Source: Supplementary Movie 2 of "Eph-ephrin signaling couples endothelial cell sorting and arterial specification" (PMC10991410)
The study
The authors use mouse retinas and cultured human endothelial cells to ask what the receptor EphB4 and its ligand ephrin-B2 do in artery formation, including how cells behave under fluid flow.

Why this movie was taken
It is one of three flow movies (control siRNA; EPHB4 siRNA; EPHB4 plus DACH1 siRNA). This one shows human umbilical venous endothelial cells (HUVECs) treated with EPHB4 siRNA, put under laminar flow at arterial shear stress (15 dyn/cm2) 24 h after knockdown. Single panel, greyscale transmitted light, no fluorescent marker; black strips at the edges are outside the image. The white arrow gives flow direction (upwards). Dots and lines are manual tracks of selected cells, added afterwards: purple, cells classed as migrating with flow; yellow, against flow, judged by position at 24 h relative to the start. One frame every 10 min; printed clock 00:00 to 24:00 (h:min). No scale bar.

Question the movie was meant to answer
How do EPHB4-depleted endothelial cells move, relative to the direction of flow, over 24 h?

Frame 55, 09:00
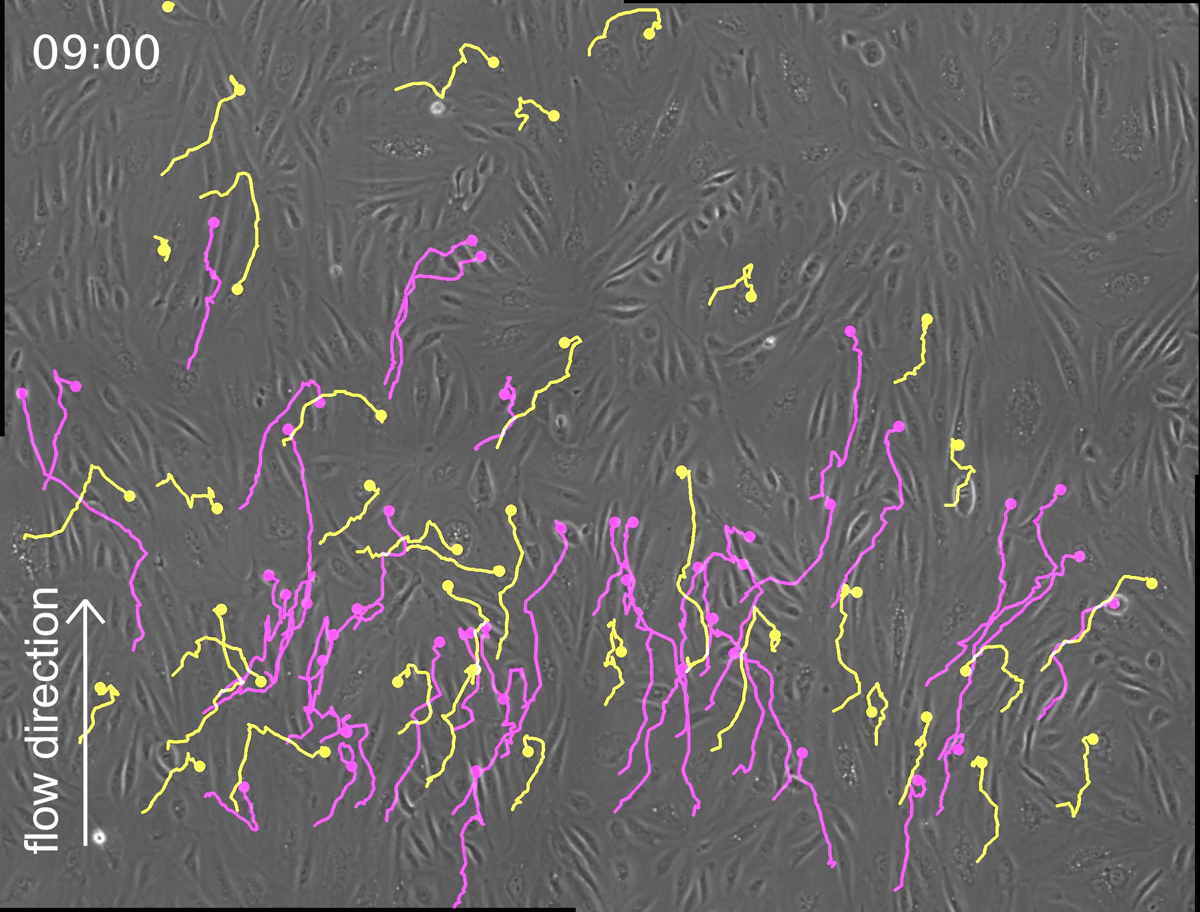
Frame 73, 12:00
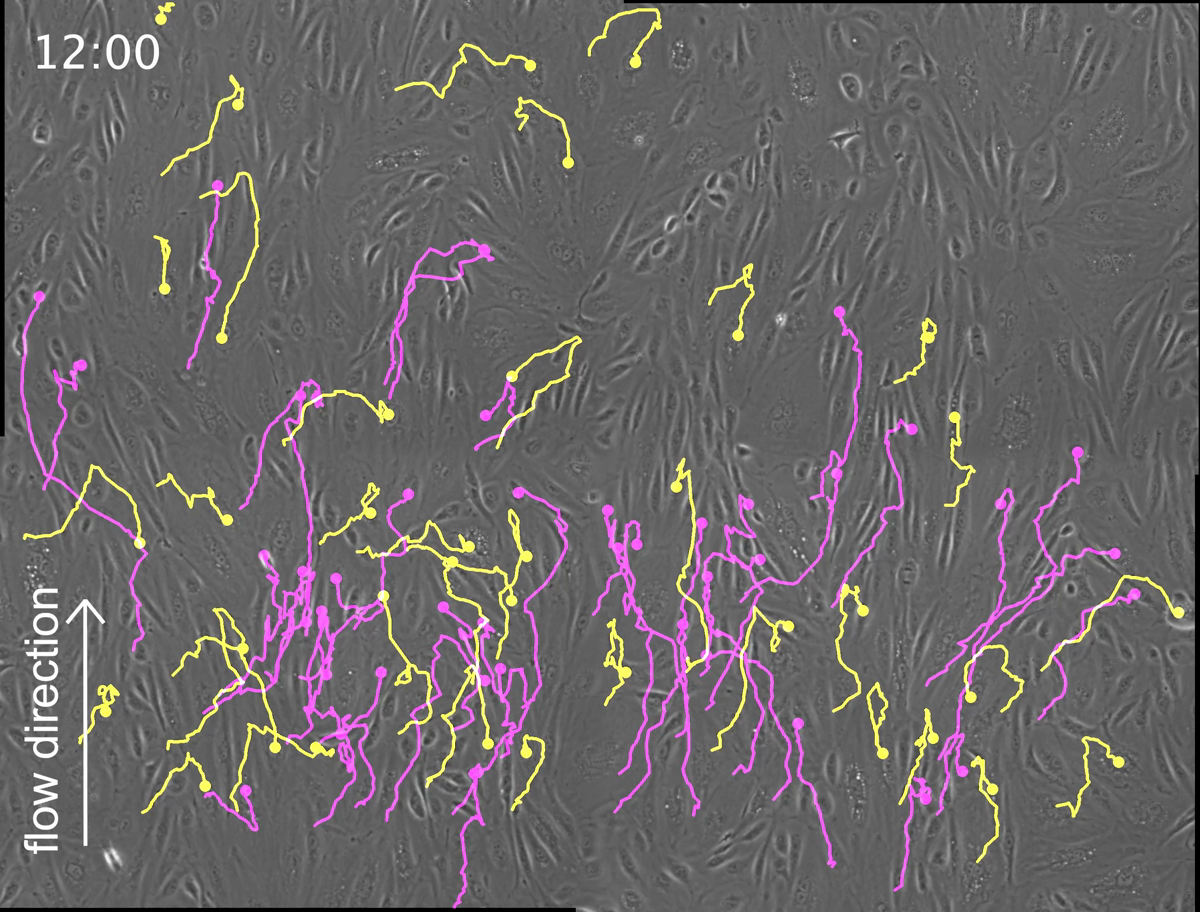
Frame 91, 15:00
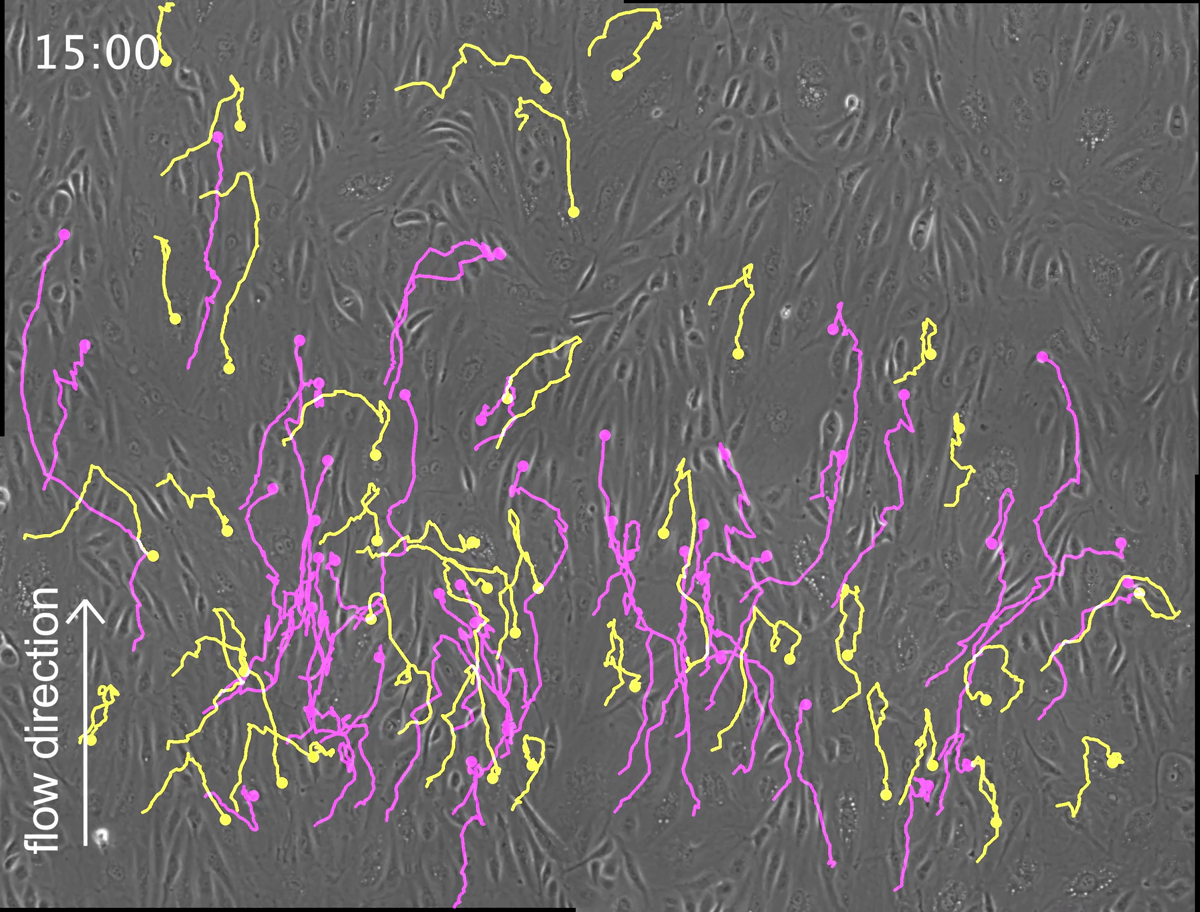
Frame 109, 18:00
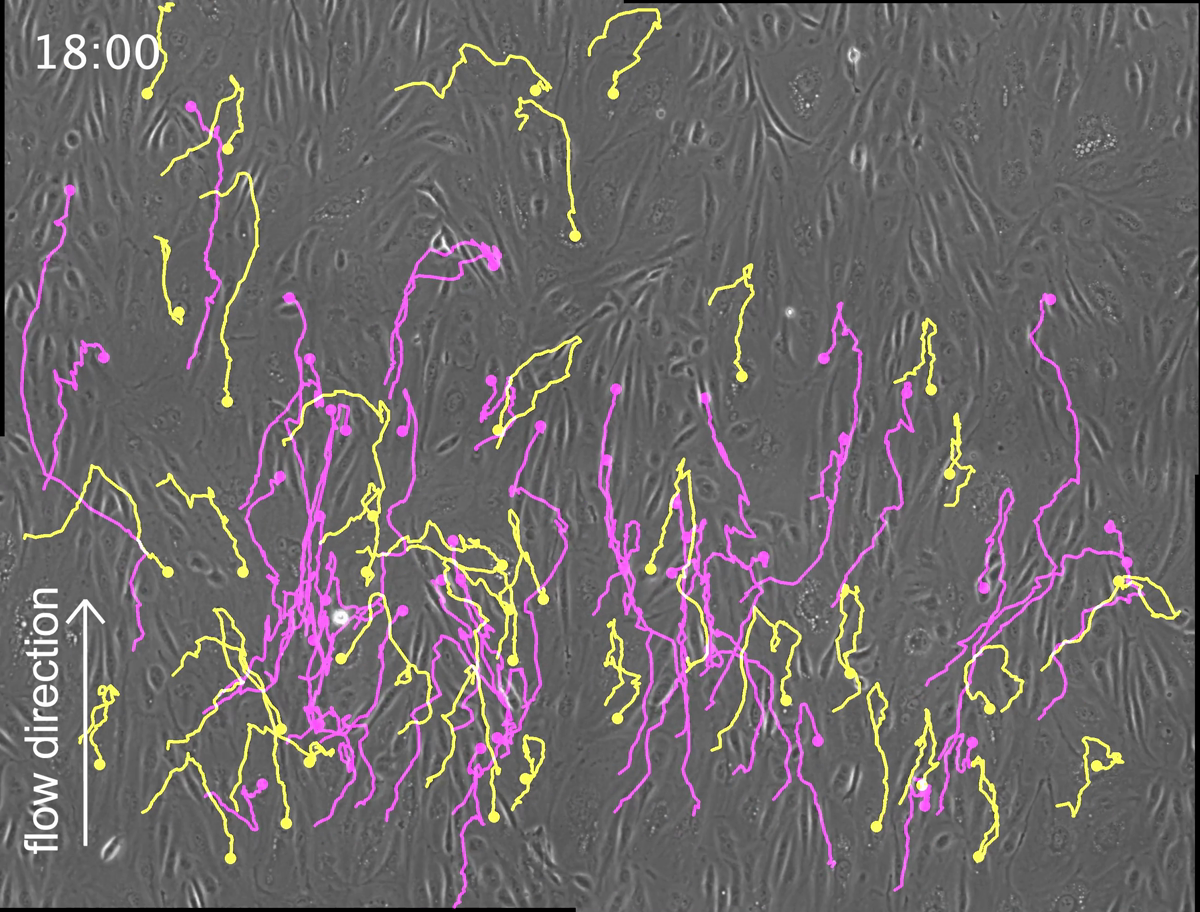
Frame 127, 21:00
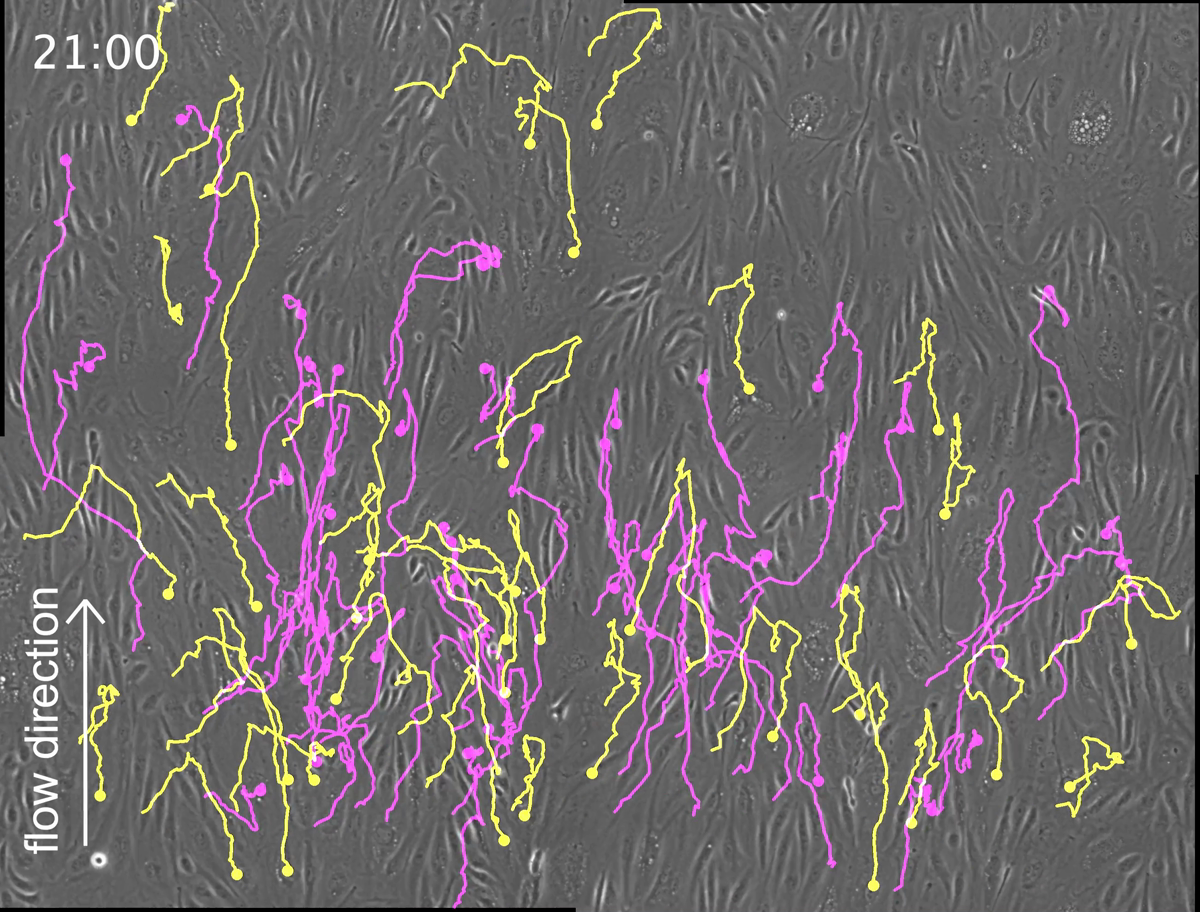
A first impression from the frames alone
A cell that divides under flow appears to repeat the downstream-then-upstream sequence. Seen: this cell goes downstream early, curls, rounds and divides. Its tracked daughter hardly moves until about 09:30, then runs downstream by roughly a cell length until about 12:00, while most against-flow cells are going upstream. It then stalls and moves upstream from about 14:20 onward. Inference: mitosis dismantles adhesions and the front-rear axis, so the daughter may meet the flow as a naive cell and restart the response clock. If so, part of the lack of synchrony in the layer could come from cell-cycle timing. This is one cell, and a neighbour could have deflected it.

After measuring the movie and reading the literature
Downstream run after division, inflated by tracking jump
One endothelial cell that divided under flow was followed by a pause, a second downstream run and then upstream movement, but the hand-drawn track skips towards the sister cell in the middle of it, and this movie cannot tell a reset by division from ordinary local movement.

Does an endothelial cell that divides under flow forget its upstream heading and meet the flow as if naive? The necessary test, both daughters of many divisions compared with matched neighbours, cannot be run on this movie, so the cause is untested.

What is seen. The cell drifts downstream, curls, rounds at 06:50 and splits at 07:30. The drawn dot rests, runs downstream to about 12:00, stalls and turns upstream. Its run, 86 px, is the largest of 27 readable against-flow tracks.

The dot is not one daughter throughout. After the split it sits on the lower daughter, while the upper sister's nucleus is visible just downstream. Between 10:20 and 10:30 it jumps 31 px and lands beside the sister; the longest of 2,736 steps in 19 clean tracks is 23 px. The jump adds about 25 px of downstream distance. The lower daughter is lost.

The jump does not explain everything. Read by eye, the upper sister is also still, then goes about 55 px downstream from about 10:10, still more than any other against-flow track. Her later identity is insecure where lines cover her.

Is the run due to division? Counts point both ways. Four tracked cells in this movie were accepted as dividing. Three fit loosely a pause, a downstream run and a later retreat: this sister, a second yellow cell (37 px run, second largest of 27) and a purple cell. The fourth carries on downstream with no pause, at an hour when most cells do. But two of the three are neighbours that divided about three hours apart and moved downstream in the same clock window. That fits place and time better than time since division.

Near the first cell, a purple neighbour with no visible rounding paused, ran about 70 px downstream between 10:10 and 13:10, and stalled, which the first reader listed as a refutation. Yet the patch is mixed: 9 of 14 nearby tracks moved downstream, only 5 by 15 px or more, all from the class defined by ending downstream, and 5 moved upstream. Shared drift is suggested, not shown. Late runs of 30 to 48 px without a seen division also occur, two of them in the double knockdown. No dividing tracked cell was confirmed in the other two movies.

The source paper's text passages, Fig. 8 and Supplementary Fig. 9b do not treat division under flow. The nearest paper opened describes fast movement of newborn dermal cells for three hours after mitosis, the reverse order.

Judgement: most likely an ordinary late excursion enlarged by a tracking jump (0.6). A reset by division (0.2) is a lead, not a result.

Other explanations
1. Division resets the flow response (first reader), about 0.2.
For: 3 of the 4 dividing tracked cells accepted in this movie fit loosely (pause, downstream, later upstream). Y24's sister: run begins about 2.7 h after division. Y17: splits at f74-f75, still at y 612-618, runs 37 px (f76-f95), later upstream. P21: divides at f56, almost still at 603-594 to f79, then 594 to 561 by f97, later back to 585.
Against: the fourth, P9, divides at f26 and goes on downstream with no pause (587 to 555 by f37), although at that hour most cells go downstream anyway, so it tests little. P21 and Y17 are neighbours that divided about 3 h apart yet run in the same clock window, which favours time and place over time since division. P16, with no visible division, moved 19 px downstream there too. Delays differ (about 1.7 to 4 h). Y24 was chosen because of its run; Y17 merges with other tracks at f91-f100; P21's automatic track had 9 uncertain steps; the screen may miss divisions without a run.

2. Division merely re-polarises a cell at random or along its division axis, about 0.1. Daughters here do separate partly along the flow axis; untested.

3. Fast migration of newborn cells as in dermal mesenchyme, about 0.05. Against: the sister is still for about 2.5 h first, the reverse order.

4. Stage drift or splice, below 0.02: background and other dots do not jump at f63-f64.

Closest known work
Nearest opened: PMC10553821 (passages read). Newborn dermal mesenchymal cells migrate fast and persistently for about 3 h after mitosis, then slow. Same: migration behaviour timed to mitosis. Differs: skin tissue, no flow, fast-then-slow, where here the sister is still first. What would be left as new is a flow heading reset by division, which is not established here.

PMC10991410 (source; passages and Fig. 8 opened): downstream-then-upstream turning in the same cells; no division analysis found.

Abstract openings only, not opened: PMC6131553 (collective keratinocyte migration and a G1/G0 state), PMC3248423 (shear and spindle orientation), PMC4798962 and PMC7960671 (endothelial polarity or migration against flow). Five searches found no paper on division resetting the endothelial flow response; this is a limited search.

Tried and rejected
- Pure tracking artefact: rejected on rereading, because the upper sister itself runs about 55 px.
- Shared local drift as an established cause: narrowed, because 5 of 14 nearby tracks moved upstream.
- Automatic dot tracking: early versions stuck on line junctions. Version 4 keeps 27 of 36 yellow tracks; several purple ones merge or swap (P1/P2, P15/P24). P32 was re-seeded and followed separately.
- A swap at f91-f109 to a large granular cell was suspected; the frames also fit one cell moving into its own granules, so it is not claimed.
- Overlay-free divisions were mostly debris or bright flattened cells. Four sites viewed gave no clean daughter pair.
- Bright-ring screening gave many false positives and can miss dim divisions; Y24, Y17, P9 and P21 were accepted in the main movie. In the other movies most hits were not inspected.
- P32 was checked for division by the screen over all frames but by eye only at f36-f62.

